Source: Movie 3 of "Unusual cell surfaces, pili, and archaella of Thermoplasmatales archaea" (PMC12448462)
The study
The authors examine two acid-loving archaea of the order Thermoplasmatales, Oxyplasma meridianum and Cuniculiplasma divulgatum, by electron cryo-microscopy, RNA sequencing and motility tests. Most members of this order are thought to lack the regular protein coat (S-layer) that surrounds many other archaea and has been proposed to anchor their rotary swimming filaments (archaella).

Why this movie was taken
It is one of two live recordings (Movies 2 and 3) from the swimming assays of O. meridianum. Cells grown at 40°C to exponential phase were diluted in prewarmed medium in a glass-bottomed dish and filmed by phase contrast with a 100× oil objective in a heated chamber. There is no fluorescent marker. Cells were filmed at 40°C, or at 55°C after 1 h at that temperature; which applies to this file is not stated. Single panel; the printed clock runs from 0.00 to 11.40 s over 229 frames, about 0.05 s apart. No scale bar is visible in the frames seen.

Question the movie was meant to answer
Do O. meridianum cells move in liquid, and if so, what kind of movement is it?

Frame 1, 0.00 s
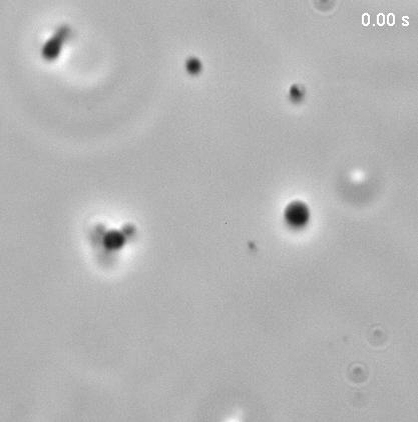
The system is a dilute suspension of *Oxyplasma meridianum*, an acid-loving archaeon whose cells must hold their shape and keep acid out largely with their membrane, if they lack an S-layer as most of their order is thought to. In other archaea, swimming is driven by the archaellum, a helical filament turned by a membrane motor that burns ATP; stator proteins are thought to brace that motor against the S-layer. A cell without that coat would need some other anchorage for the torque to push it forward, so the recording asks whether these cells swim at all, and how.

At time zero the cells are mostly compact and rounded, of unequal size, as expected for pleomorphic cells without a rigid wall. One is elongated with a fainter end, either two attached cells or one tilted out of focus, and another dense body carries smaller lobes, perhaps a small cluster or budding cell. Blurred, ringed or bright-centred objects probably lie at other depths, so some cells appear to be suspended rather than settled. Archaella are too thin to see here. One frame cannot show motility: sustained directed paths would indicate swimming, whereas jitter would fit Brownian motion and a shared drift would fit flow.

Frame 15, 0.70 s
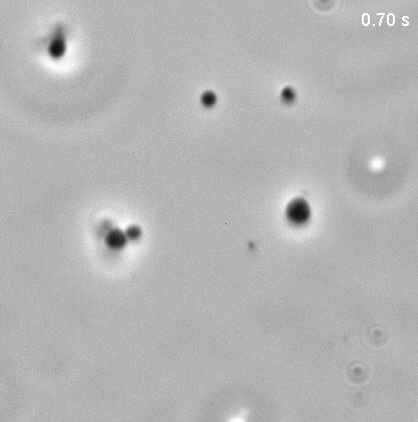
The cells so far move mostly as passive bodies jostled by thermal collisions with water, with no clear sign of swimming. The small round cell that travels farthest, about two of its own diameters, does so in uneven steps with a partial reversal and a pause. Its nearest small neighbour wavers and ends close to where it began, while the out-of-focus cell drifts away and then partly returns. These differing paths argue against one shared flow, and an immobile speck beside the large cell rules out stage drift. The largest cell barely shifts: over 0.2 s it moves only about a tenth as far as the freely wandering cells, although it is just one and a half times their diameter. Greater drag alone cannot explain that, so it is probably held at the glass.

The elongated body swings around, and its fainter end nearly disappears before reappearing, which supports an object tilting through the focal plane. In the cluster, the side lobes wobble and change focus but stay beside the dense cell, so they are probably loosely attached. Weak or intermittent propulsion of the small cell remains possible over only 0.7 s.

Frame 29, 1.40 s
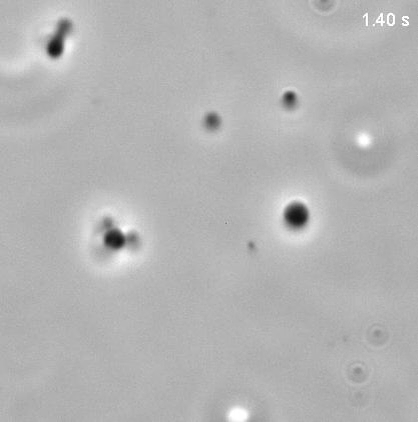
The cells still look thermally jostled, although one small round cell now drifts persistently enough to keep weak propulsion in question. It moves a little over one diameter, mostly in one direction, with sideways wavering and a faster last step, and it blurs as it leaves the focal plane. Its small neighbour blurs, partly refocuses and ends almost where it began. The out-of-focus cell wanders back and forth, then shifts roughly opposite to the drifting cell, again arguing against a shared flow. A shift of about a diameter in 0.7 s is plausible diffusion for a roughly micrometre-sized cell.

The elongated body tilts its fainter end into focus, revealing two lobes joined by a narrow neck: probably a dividing cell or an attached pair. In the cluster, one side lobe blurs while the other becomes more distinct, so it is probably rocking. The large cell shifts slightly and loses its pointed outline, perhaps by rotating, which makes firm attachment to the glass less likely.

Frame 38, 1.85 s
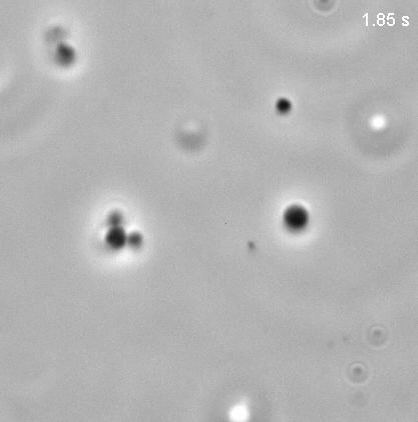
The cells still behave mainly as thermally jostled bodies, and the best candidate for swimming has become less convincing. The small round cell that had been drifting steadily first moves about one diameter toward the level of the cluster, nearly stops, then shifts a similar distance at roughly a right angle. It also defocuses into a pale disc, so it is moving in depth as well. Such a turn fits Brownian motion, although a weakly propelled cell that reorients could look similar. Its neighbour shifts only about half a diameter and comes into focus, while the bright-centred cell backtracks before heading the opposite way to the drifting cell.

The two-lobed body swings by roughly 45° while keeping its neck, then both lobes blur, so it turns as a connected unit. Rotational diffusion can do this in half a second for micrometre-sized cells. In the cluster, both side lobes sharpen beside the dense cell, probably three adhering cells or incompletely separated daughters rocking together. The large cell barely moves.

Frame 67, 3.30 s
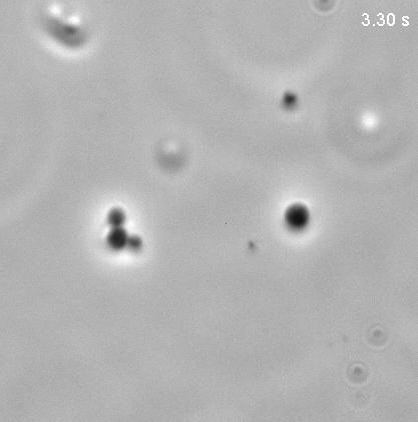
The cells still show no sustained propulsion, and the small round candidate now moves even more like a diffusing body. It goes about one diameter toward the large cell's level, pauses, jumps back about one and a half diameters, then reverses again, ending roughly two diameters from its start. It also sharpens and fades back to a pale disc, so it wanders in depth too. Such a zigzag fits thermal diffusion of a micrometre-sized cell in warm, less viscous medium, although brief pushes with frequent reversals cannot be excluded. Its small neighbour moves less than a diameter, and the bright-centred cell goes back and forth.

The two-lobed body swings again, then loses focus as a whole, and its lobes become a pair of bright centres. This supports two similar joined cells, dividing or adhering, that have shifted together in depth. In the cluster, one lobe sharpens while the other fades and returns, still attached, as expected from rocking. The large cell only jitters.

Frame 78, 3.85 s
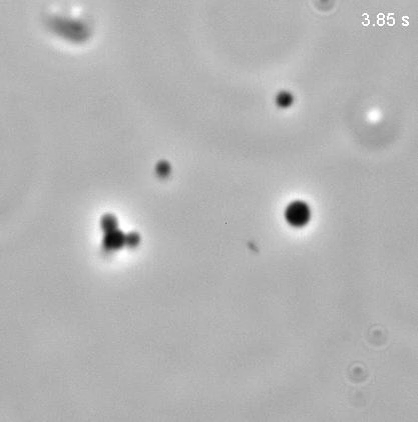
The cells remain thermally jostled, with no directed run. The small round candidate shifts about one diameter sideways within 0.1 s, wavers, then turns toward the level of the large cell, ending less than a diameter from where it began. Its small neighbour also wanders less than a diameter.

The candidate's abrupt return from pale disc to compact dark cell, between 3.60 and 3.65 s, is probably not a burst of swimming: its neighbour, the cluster's lobes and the large cell sharpen at the same moment, so the focus likely changed. The speck beside the large cell begins to lengthen then too, without moving, so it lies in the sample and shows that the stage is not drifting. Its appearance had been steady before, so the candidate's earlier fading was real movement in depth.

In the cluster, both side lobes had faded by 3.40 s while the central cell stayed dark, consistent with tilting. They now sit at new angles but remain attached, suggesting a flexible junction or rotation of the whole group. The two-lobed body swings slightly and shows three bright centres in a row at 3.55 s, so it probably holds at least three cells, which makes a simple dividing pair less likely.

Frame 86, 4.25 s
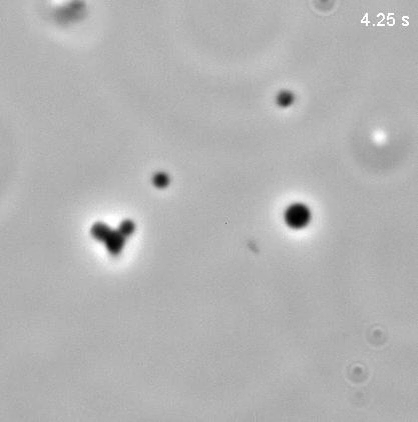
The cells still behave like thermally jostled bodies, and rotation is now clearest in the cluster. Its two side lobes swing the same way around the dense cell, back partway after 4.05 s, then forward again, for a net turn of roughly 40°. Because both lobes turn together, rotation of the whole group explains more of the new angles than a flexible junction, though the angle between them narrows somewhat, from bending or tilting. Such reversals fit rotational diffusion better than a motor turning steadily one way. Between 3.95 and 4.05 s the dense cell also shows a third arm opposite the lobes, giving a Y shape. The fixed speck fades at the same moment, so a focus change probably helped reveal another member of the group; growth would be far slower.

The small round cell nearest the cluster sharpens and drifts less than a diameter toward the cluster's level, slowing near the end. The other small cell shifts and blurs briefly, then returns. The bright-centred cell moves more persistently, by over one small-cell diameter, so weak propulsion cannot be excluded for it, but 0.3 s is too short to call a run. The two-lobed body moves the opposite way, toward the edge of view, which argues against shared flow. The large cell barely shifts.

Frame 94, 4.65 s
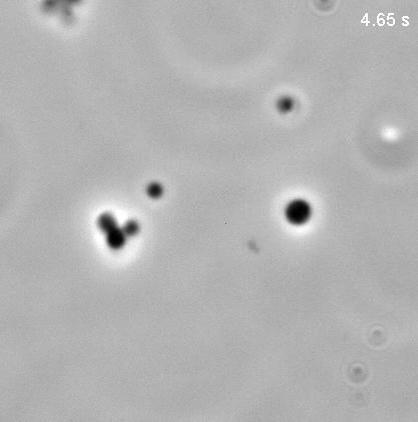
The cells still show thermal wandering rather than swimming, and the bright-centred cell loses its case for propulsion. Its earlier persistent drift does not continue as a straight run. It moves about half a small-cell diameter with small wavers, then veers after 4.50 s and covers most of a diameter sideways in about 0.15 s. A brief push remains possible, but one fast step is also expected of diffusion.

The small cell nearest the cluster approaches it by less than a diameter, with a slight retreat midway. The other small cell and the large cell shift slightly in opposite directions, which argues against flow. The cluster's two lobes turn together, swing partway back, then forward again, for a net 10–25°, as rotational diffusion would produce.

The body at the edge of view again shows a faint third lobe, as it did at 3.55 s, so it is probably a small aggregate whose members tilt in and out of focus rather than a dividing pair.

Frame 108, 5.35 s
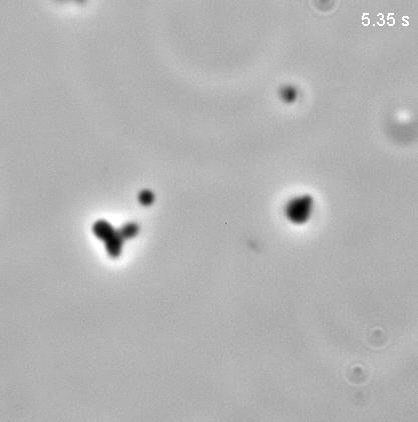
The cells still wander thermally, and tumbling now reveals more of their shape. The cluster turns one way until about 5.00 s, then swings back to near its starting orientation. Such a reversal fits rotational diffusion better than a steadily turning motor. The dense cell lengthens as it turns, and the side lobe now joins partway along by a neck, so what looked like one compact cell was probably an elongated cell, or overlapping cells, seen nearly end-on.

The large cell shows a bulge at 5.00 s that nearly vanishes, then returns as a blunt corner by 5.25 s. It is probably rolling a fixed asymmetry, such as a bud or small attached cell, through view; active reshaping is possible but less likely.

The small cell nearest the cluster approaches by about two-thirds of a diameter, then hovers without attaching. The edge aggregate drifts out of view, ending its track. The bright centre's late jump outpaces its surrounding disc, so it is partly a defocus effect, not evidence of propulsion.

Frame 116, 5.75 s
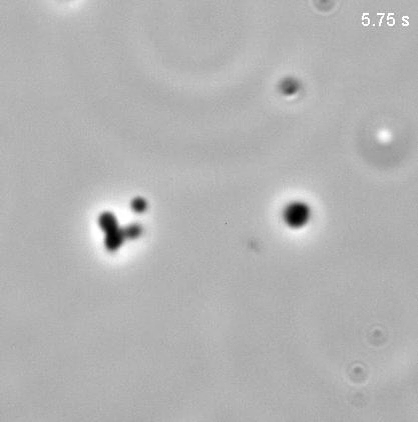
The cells still mostly wander and tumble thermally, but the bright-centred cell now gives the best hint of a directed path. It moves toward the level of the large cell in successive steps without a clear reversal, and its disc follows by more than one small-cell diameter, so this is real displacement. The disc also widens and its bright centre becomes more central, so changing focus probably exaggerates the shift. In 0.4 s, diffusion could still cover this distance, and weak propulsion is not excluded.

The small cell nearest the cluster approaches, backs away by 5.60 s, then returns by about one diameter without attaching. The other small cell also reverses direction and defocuses.

The cluster turns by roughly 30° by 5.50 s, then rocks partway back with its side lobe following. A waist in the dense body favours two joined cells or a dividing cell. The large cell loses its corner after 5.60 s, as expected if it rolls.

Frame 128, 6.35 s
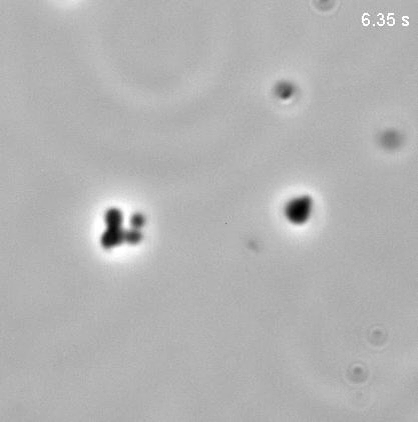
The cells still wander thermally, but the small cell hovering by the cluster now closes on the side lobe and may be starting to adhere. It approaches steadily until 6.05 s, then stays about one cell diameter from the lobe, centre to centre, as touching cells would. It blurs at 6.15 s while the lobe stays sharp, so any contact was still loose. After it refocuses, both shift together in the last 0.1 s, which supports weak attachment, although fluid dragged along by the turning cluster could also carry it.

The cluster rocks back and forth before swinging to a net turn of roughly 20°, again without steady rotation.

The bright-centred cell does not continue its directed path. It wavers sideways with little net shift, while its disc shrinks into a compact dark cell. The other cells keep their focus, so it has probably moved in depth toward the focal plane.

The large cell's corner reappears from about 6.15 s, supporting a fixed asymmetry rolling into view.

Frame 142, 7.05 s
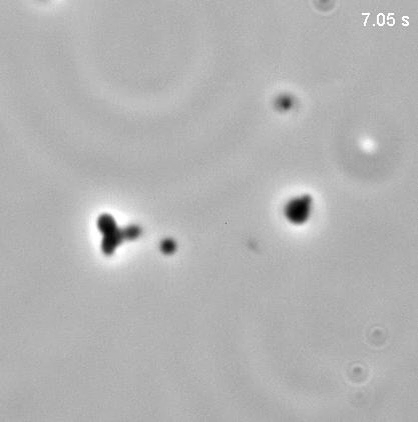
The small cell fails to adhere to the cluster: it slides around the side lobe's tip, then escapes. It keeps about one cell diameter from the lobe, centre to centre, while moving from its flank to its end by 6.60 s, and is still lined up with it at 6.70 s. A gap opens by 6.80 s, and by 7.05 s the centres lie over two diameters apart. I read the earlier shared shift as weak attachment, but brief contact or water dragged by the turning cluster now fits better. The escape keeps roughly one direction, though with turns. It covers over two diameters in 0.7 s, about twice what diffusion would typically give, so a weak push is not excluded.

Two cells far out of focus, seen only as large rings, both drift one to two diameters toward the cluster's side of the field. Such a common motion is probably a current at another depth. The escaping cell heads sideways the other way, so that current alone does not carry it.

The cluster swings by 6.45 s, rocks back by 6.70 s, then forward again. Its lobe now joins near the dense body's waist, probably because tumbling has changed the view. The bright-centred cell's disc widens again while the others stay in focus, so it has wandered back in depth. The large cell's corner sharpens into a small knob, supporting a bud or attached cell.

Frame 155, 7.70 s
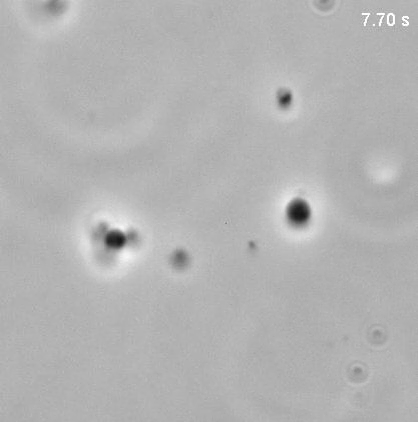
The cells still tumble and wander thermally, and the cluster now proves to hold at least four bodies. Until 7.40 s its waisted dense body and side lobe only rock. Then a round, dense cell stands out at the junction and stays sharp, while three lobes around it fade. My reading of a dense pair plus one lobe was therefore too simple: several smaller cells or buds probably surround a larger one. Tilting may contribute, but several other cells blur or sharpen from about 7.50 s, so the focus probably shifted, and these fades say little about movement in depth.

The large cell's knob swings by roughly 40° before fading at 7.50 s, supporting an attached bud carried round by rolling.

The small cell's escape does not become a run: it wavers in place until 7.50 s, then shifts about one diameter farther away while blurring. The bright-centred cell heads about two small-cell diameters toward the large cell's level, with a partial reversal near 7.40 s. Weak propulsion remains possible, but refocusing may exaggerate its path.

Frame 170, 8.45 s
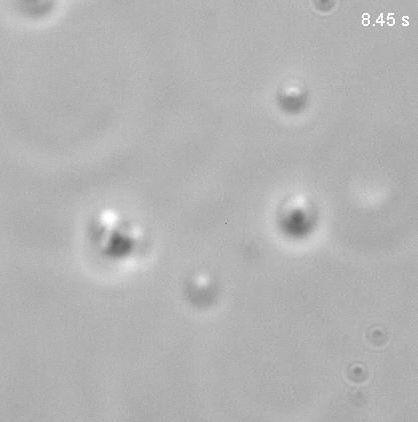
The cells still wander without a convincing run, and the most visible change comes from focus. Between 7.80 and 8.45 s, nearly every cell widens, pales and gains a bright patch on the same side, which separate cells would not do together by swimming or remodelling. The large cell's new bright cap is therefore not evidence of a bud or internal compartment, and the cluster's bright lobes cannot be used to count its members.

The small cell that escaped the cluster keeps moving away, by nearly two diameters. It sharpens briefly at 7.80 s, then blurs, advancing unevenly with sideways wavering from about 8.10 s. Diffusion would typically carry it a little over one diameter in this time, so the path is long but not exceptional, and weak propulsion remains possible. The pale cell beside the large one moves about one and a half diameters, partly sideways toward the cluster, as the deep ringed cells do, so a current at its depth may carry it. The escaped cell goes sideways the opposite way, so that current alone does not explain its path. The large cell's slight shift of its dark centre is probably only defocus.

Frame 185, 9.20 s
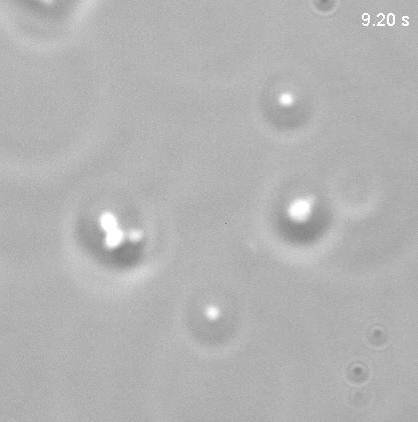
The cells still make no straight swimming run, but the small cell that left the cluster moves somewhat farther than jostling would usually take it. It goes nearly two more diameters away in 0.75 s, keeping that overall direction while wavering sideways, where diffusion would typically give a little over one. With cells about 1 µm across, as described for this species (PMC11349054), that is roughly 2 µm per second, close to the 1.6–3.3 µm per second reported for swimming haloarchaea (PMC8191957). Its slow pace therefore cannot rule out an archaellum, though one such excursion is still within reach of diffusion. The small cell above the large one shifts less and slightly the opposite way sideways, so flow shared by both does not explain the two paths.

Nearly every cell widens and gains a brighter centre, again pointing to a focus change rather than cell remodelling. I said the cluster's bright lobes could not help count its members, but isolated small cells now give one bright centre each, whereas the cluster gives a joined pair plus a smaller side spot, suggesting at least three bodies. They rock slightly but stay together. The large cell's centre gains a small point by 9.20 s, consistent with its earlier knob.

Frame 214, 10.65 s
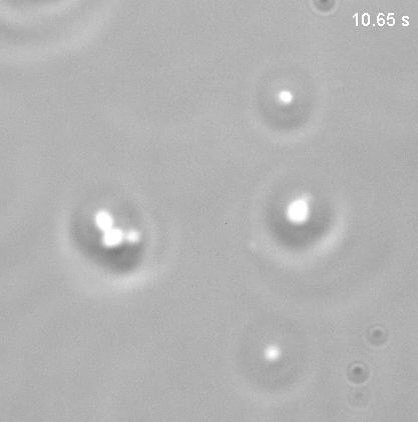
The small cell that left the cluster now makes its longest outward excursion, and diffusion alone becomes an unlikely explanation. It moves roughly four diameters in 1.45 s, where its own jostling would typically give about one and a half. It goes quickly until 9.45 s, slows, veers sharply sideways from about 9.95 s, and is fast again after 10.5 s. Pausing and turning would fit a weak swimmer that reorients, but also an uneven current. The small cell above the large one only jitters, as it would if held near the glass, so it cannot report such a current. The mover's disc widens more than the other cells', implying real movement away from the focal plane, where convection may differ; in other heated chambers, thermal drift can differ between planes (PMC9069135).

The cluster rocks one way until 9.70 s, back by 10.15 s, then forward again, without steady rotation. At first the joined pair and side body turn together, but in the final swing the side body hardly follows and their angle opens by about 20°. That suggests a flexible junction, or tilting seen in projection. The large cell stays nearly in place.

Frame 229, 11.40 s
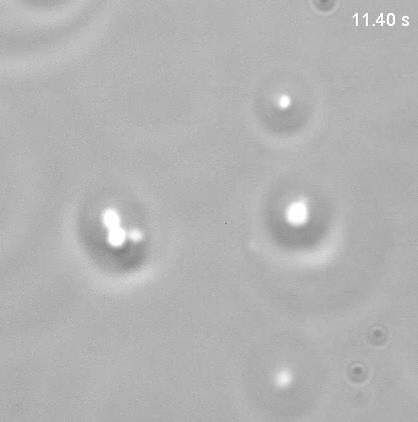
The small cell that left the cluster still makes no straight run. It steps sideways by 10.80 s, moves outward in two uneven bursts until about 11.15 s, then nearly stalls and turns partly back, a net shift of roughly one and a half diameters, which diffusion alone could give. Its disc widens and fades while the other cells' discs do not, so it is still moving in depth away from focus.

The small cell above the large one drifts sideways by under a diameter until 11.15 s, then returns, staying within the small area it has occupied since the start. This supports its being held near the glass, by contact or a flexible tether. The large cell stays put too, so neither can report a current.

The cluster's side body swings toward the joined pair, then back; the pair turns by about 10°. Changes around the large cell's rim suggest rolling.

Over these 11.4 s, no cell makes a fast, straight run, and most motion is thermal. The small cell is the exception: its net path of about 18 diameters is roughly four times what its own fast jostling predicts, so weak swimming or a local current probably added to it.

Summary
*Oxyplasma meridianum* cells in this suspension are jostled by water molecules, and most of the motion is thermal or restrained.

One small round cell zigzags from 0 to 4 s, skirts the cluster at about 6.0–6.7 s, then keeps moving away with stalls and turns. Its net shift over 11.4 s is about 18 of its own diameters. The bright-centred cell wanders at a similar short-term rate but ends only one and a half diameters from its start by 7.70 s, as a diffusing body can.

The cluster rocks and rolls almost in place. The largest cell and the other small cell also stay within a fraction of a diameter of fixed points, so they are probably held near the glass. Two deep, ringed cells drift together at about 2.4 small-cell diameters per second between 4 and 9 s, probably in a current at another depth. The joint change of most cells into bright spots after about 7.8 s is a focus change, not a cell response.

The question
The movie answers partly. Cells move, but none makes a fast, straight run: the cluster's turns reverse, and the bright-centred cell backtracks. The small cell is the exception. Its fast jostling predicts a net shift of about 5 diameters, so 18 is too far for diffusion alone; a steady push of about 1.7 diameters per second fits. With cells about 1 µm across (PMC11349054), that is close to haloarchaeal swimming speeds (PMC8191957). A current is the main alternative, since heated chambers can have drift that differs between planes (PMC9069135). The deep cells show one here, but after 6.3 s the small cell heads sideways against it. In the companion recording, two cells swim smoothly at 7–8 diameters per second while the free cells around them drift more slowly, so the species can swim; nothing here matches that. Weak swimming of one cell is plausible but not proven without a dead-cell control.

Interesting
1. The cluster, largest cell and upper small cell stay near fixed positions. The upper small cell jostles like a tethered body: its spread stops growing after about 1–2 s. Filaments or membrane contact may hold these cells to the glass. Confidence in confinement is high, in filaments low. Test with passivated glass, filament shearing and laser-trap pulling.

2. The cluster stays together through repeated tumbling, with necks between members (3.30, 5.35 s), and the largest cell carries a recurring corner or knob. These could be incomplete divisions, buds or adhesion. Confidence in joining is high, in its cause low. Test with longer time-lapse, membrane dye and cryo-tomography of the necks.

3. The small cell touches or nearly touches the cluster's side lobe, slides around it and leaves (6.05–7.05 s). Cell-to-cell adhesion may therefore be selective or slow, so that brief encounters rarely hold. Confidence is low, from one event with uncertain depth. Test by counting encounters in three-dimensional tracks, across temperatures and after filament removal.

